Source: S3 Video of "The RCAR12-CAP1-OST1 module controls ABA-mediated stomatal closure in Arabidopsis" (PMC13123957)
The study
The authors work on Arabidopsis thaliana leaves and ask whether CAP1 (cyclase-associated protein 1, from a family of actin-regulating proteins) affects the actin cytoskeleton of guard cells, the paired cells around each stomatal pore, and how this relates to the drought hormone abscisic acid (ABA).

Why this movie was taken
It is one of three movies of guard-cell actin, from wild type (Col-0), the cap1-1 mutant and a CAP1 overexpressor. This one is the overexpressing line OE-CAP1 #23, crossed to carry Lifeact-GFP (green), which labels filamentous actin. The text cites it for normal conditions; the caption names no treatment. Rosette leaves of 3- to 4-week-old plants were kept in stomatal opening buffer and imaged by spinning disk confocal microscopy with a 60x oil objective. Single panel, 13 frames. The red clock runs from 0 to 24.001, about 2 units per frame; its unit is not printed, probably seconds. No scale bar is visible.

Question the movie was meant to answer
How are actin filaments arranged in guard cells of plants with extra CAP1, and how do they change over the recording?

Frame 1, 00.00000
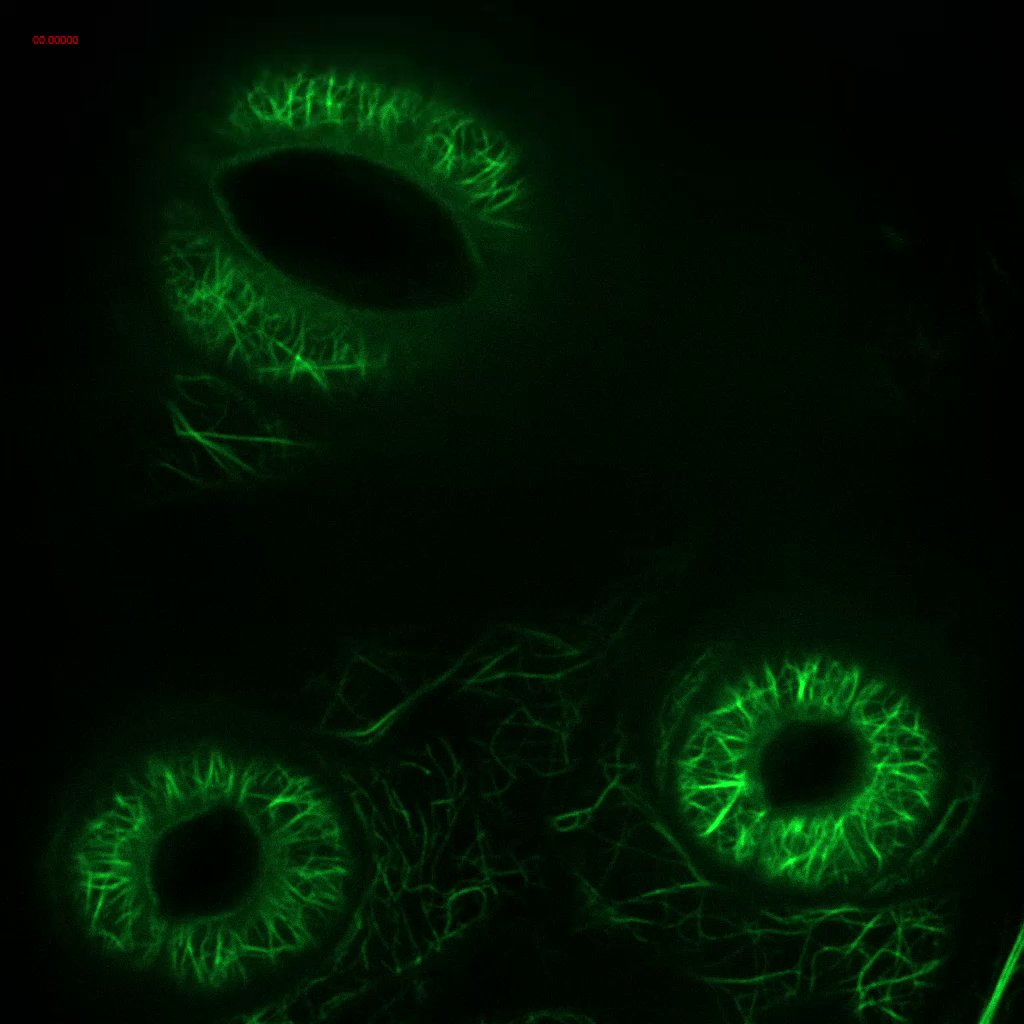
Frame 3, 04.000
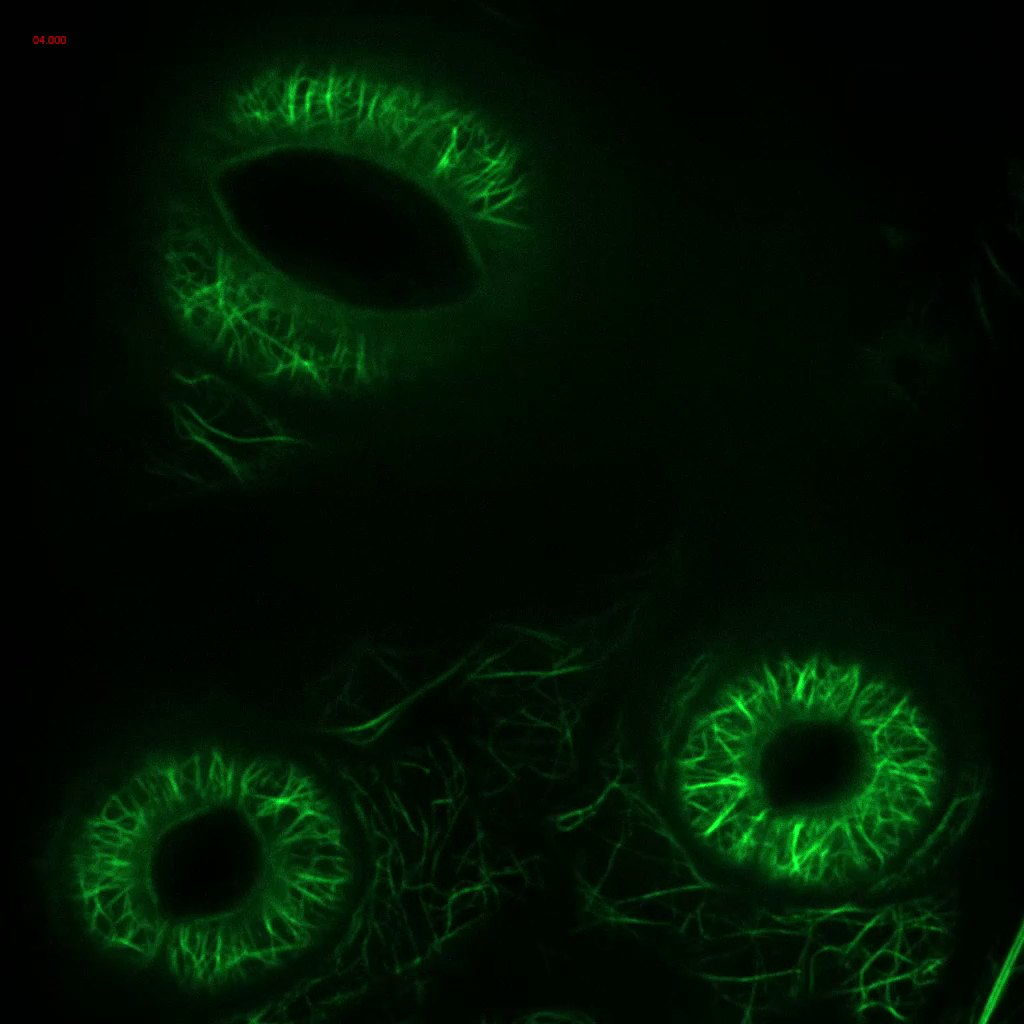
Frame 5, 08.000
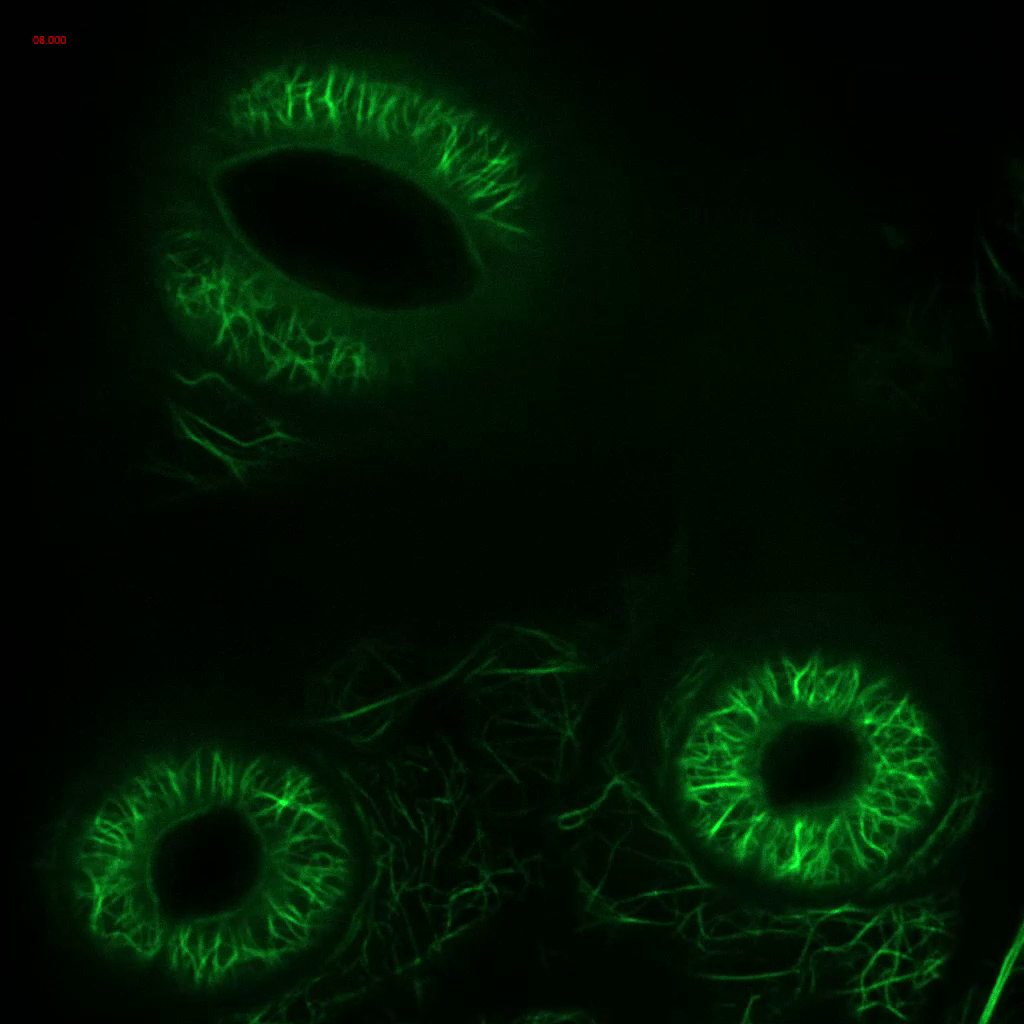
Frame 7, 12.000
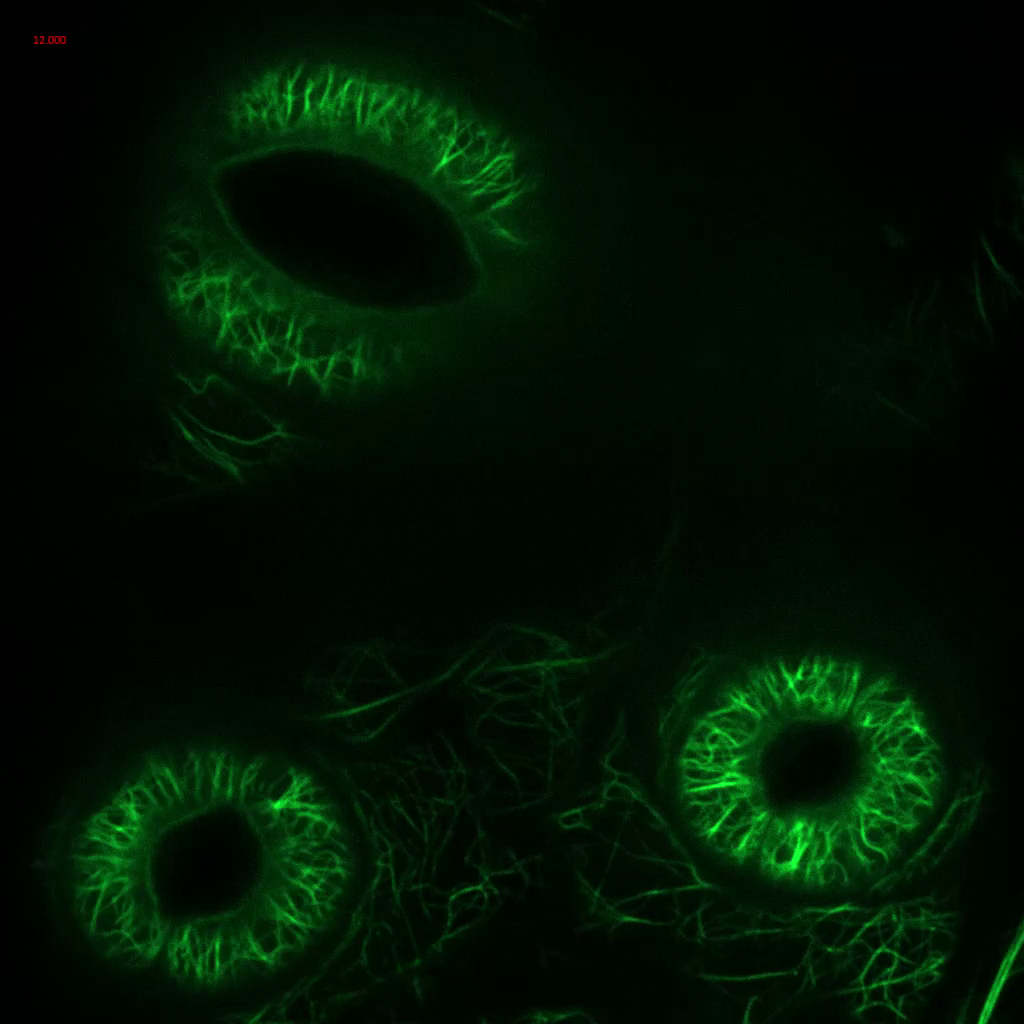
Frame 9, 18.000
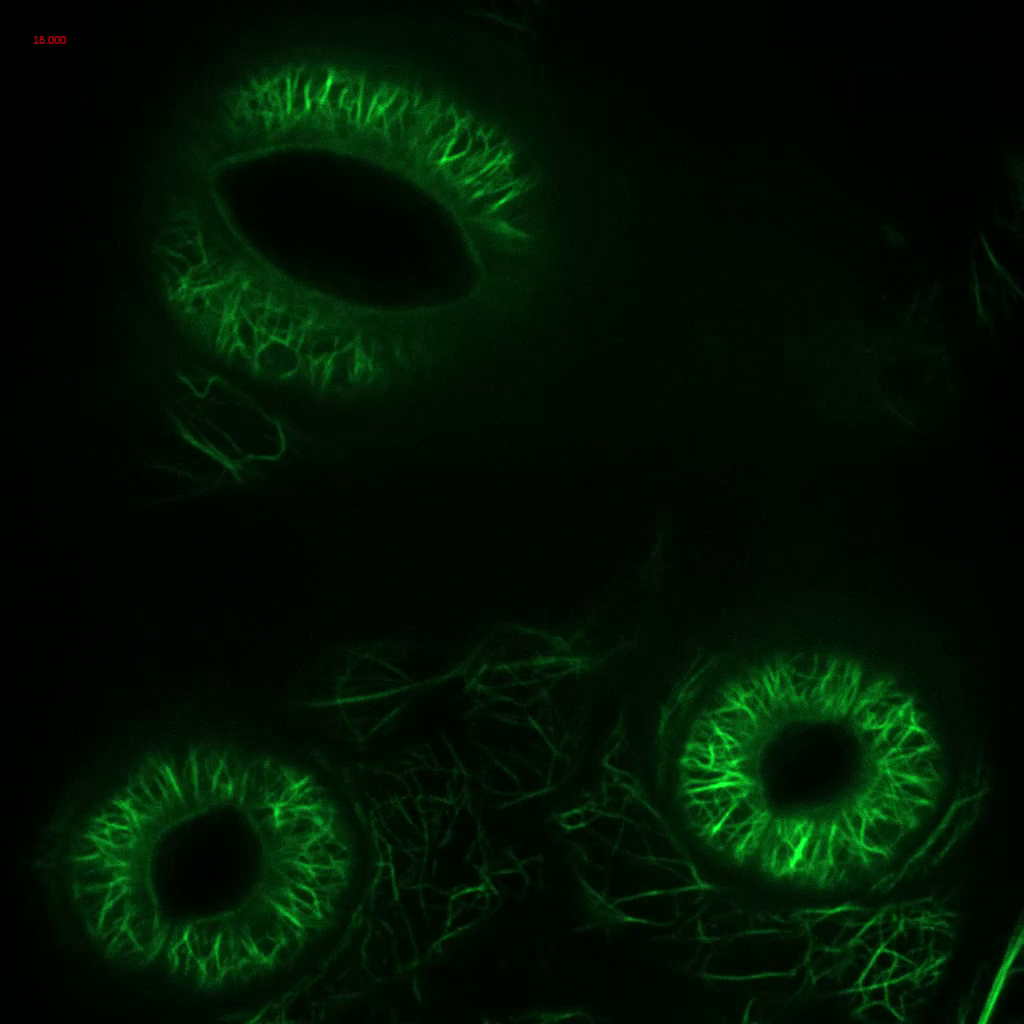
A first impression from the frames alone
Guard-cell actin pattern decorrelates faster in the CAP1 overexpressor than in wild type or cap1-1. Measured in the summary: after 10 clock units each stoma's fine pattern correlates 0.34 to 0.52 with itself here, against 0.70 to 0.79 in wild type and about 0.96 in cap1-1. Known: CAP proteins help cofilin disassemble filaments and recharge actin monomers. Inference: turnover may scale with CAP1 dose while the radial pattern survives, so array geometry and filament turnover may be controlled separately. It rests on one movie per genotype, and focus drift, noise or a static blurred plane could produce the same ordering.

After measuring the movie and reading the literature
Extra CAP1: guard-cell actin pattern changes faster
In three short movies, one per plant type, the actin pattern of leaf-pore guard cells changed fastest in all 3 pores of a plant with extra CAP1, more slowly in both pores of a normal plant, and hardly at all in both pores of a cap1 mutant, but whether CAP1 causes this by filament breakdown is untested.

Missing tests first: there is one movie per genotype, no second overexpressor line, no rescue of the mutant, and no filament was scored for severing or growth. CAP1 as cause, and turnover as mechanism, are therefore untested.

What is seen is clear. Actin in guard cells is constantly rebuilt, and CAP proteins help ADF/cofilin dismantle filaments. The three movies have equal printed intervals. I masked the filament ring of each stoma and asked how much fine pattern survives 10 units. In the overexpressor, 4 of 4 regions from 3 stomata keep 0.25-0.51; both wild-type stomata keep 0.70 and 0.77; both cap1-1 stomata keep 0.95. Filament ridges still in place are 0.30-0.59, 0.62-0.66 and 0.96-0.99. Overlays show it by eye: mutant filaments coincide after 10 units, most overexpressor filaments do not.

Usual artefacts do not make this order. Added noise or blur does not bring the slower movies near the fast one, grain is similar, and the order stays after warping all movies: 0.33-0.57, 0.66-0.76, 0.94-0.96. The rim of the large overexpressor stoma is steady at 0.93. A jump at frames 11-12 lies outside the interval. The mutant movie is not a repeated still.

Several measurements weaken it. One overexpressor guard cell almost matches wild type in ridge persistence (0.59 against 0.62), and one-step correlations overlap. In wild type the rim changes as much as the filaments and the field dims, so its rate is only an upper bound. Two small overexpressor rims were not measured. Background residuals repeat more in the overexpressor, which may exaggerate ratios, though not plain lag 5. Pavement actin does not separate overexpressor from wild type, except one small patch as fast as guard cells, so I do not claim guard-cell specificity.

The radial layout visibly survives fast rearrangement, but separate control of geometry and turnover is inference, and three genotypes with one movie each are not a dose curve.

The paper already calls cap1-1 actin more stable, says CAP1 loss weakens turnover, and shows overexpressor actin to be LatA-sensitive. It cites S3 only for thin, less bundled filaments; I found no rate from the movies. FIMBRIN2, by FRAP, is the nearest published guard-cell turnover case I opened. The finding is real as an observation, expected in direction, and new mainly as overexpressor faster than wild type, which needs replicate movies with FRAP or single-filament tracking.

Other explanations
1. Between-leaf or between-session variation unrelated to CAP1 (age, time since mounting, temperature), about 28%. For: 1 field per genotype; two OE stomata are small and round-pored and may be younger; one OE guard cell nearly matches Col-0 ridge persistence; one OE pavement patch is also fast (0.36). Against: 4 of 4 OE regions below both Col-0 stomata in correlation; two larger OE pavement regions behave like Col-0. Not excludable.

2. Filament motion or buckling (sweeping, myosin, streaming) rather than assembly and disassembly, about 10%. For: apparent lag-5 displacement 1.7-2.1 px in OE, 0.7-0.9 Col-0, 0.3-0.4 cap1-1. Against: warping recovers only about 0.1 of OE correlation. Motion larger than filament spacing between frames would look like turnover, so it probably contributes.

3. Focus drift or imaging plane, about 6%. For: jump at frames 11-12; planes unmatched; rims of two small OE stomata untested; the rim test is uninformative in Col-0. Against: OE frames 1-11 nearly steady in brightness and contrast, rim of the large stoma 0.93; Col-0, which does dim, changes less.

4. Noise, blur, grain or compression, about 1%. For: background residuals correlate most in OE (0.33). Against: noise and blur tests keep the order, plain lag 5 keeps it, and cap1-1 is not a repeated still.

5. Stomatal aperture: PMC6600335 reports different actin dynamics in open and closed stomata. cap1-1 stomata here are wide open yet static, so aperture alone does not give the order; not measured further.

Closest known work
Nearest: PMC13123957 (source, opened): same plants and movies, same direction (mutant stable, OE LatA-sensitive). Left as new: a rate measured from the movies, above all OE faster than Col-0 with the radial layout kept. Its ref 34 reports reduced actin dynamics in cap1-1 pollen tubes (same mutant, other cell); I did not find or read it.

PMC13071139 (opened passages): FIMBRIN2 loss slows guard-cell actin turnover, by FRAP. Same kind of finding in the same cell type for another actin regulator; no CAP1 and no overexpressor rate in what I read.

PMC6600335 (opened passages): wild-type guard-cell filaments tracked singly, elongation about 0.4-0.58 um/s, severing 0.01-0.07 breaks/um/s; no CAP1 in the passages read.

PMC13581890 (opened passages): ADF4-RCAR12 in stomata; the passages gave no actin movie measurement.

PMC5014199 (opened passages): yeast Srv2/CAP among disassembly factors; loss, not overexpression.

PMC7543520 (opened passages): CAP review; its relevant hit was a reference entry naming Arabidopsis CAP1 as the first plant actin nucleotide exchange factor.

Abstracts only: PMC6322581 (ADF5 in guard cells), PMC6876575 and PMC6888645 (CAP with cofilin in vitro).

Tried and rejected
Rejected as full explanations: added noise and blur, filament grain, unequal printed interval, a frozen or repeated cap1-1 file, local motion recoverable by warping, simple sample drift (end-to-end shifts mostly under 3 px, about 6 px apparent in one OE pavement patch).

Withdrawn from my first version: that the effect is stronger in guard cells than in pavement cells. Pavement OE and Col-0 overlap, but one OE patch was as fast as guard cells.

Not resolved: single-filament severing and lifetime, matched plane, rims of the small OE stomata, the authors' tables. Searches found no time-lapse rate in CAP1-overexpressing guard cells; they cover titles and abstracts of open papers only.

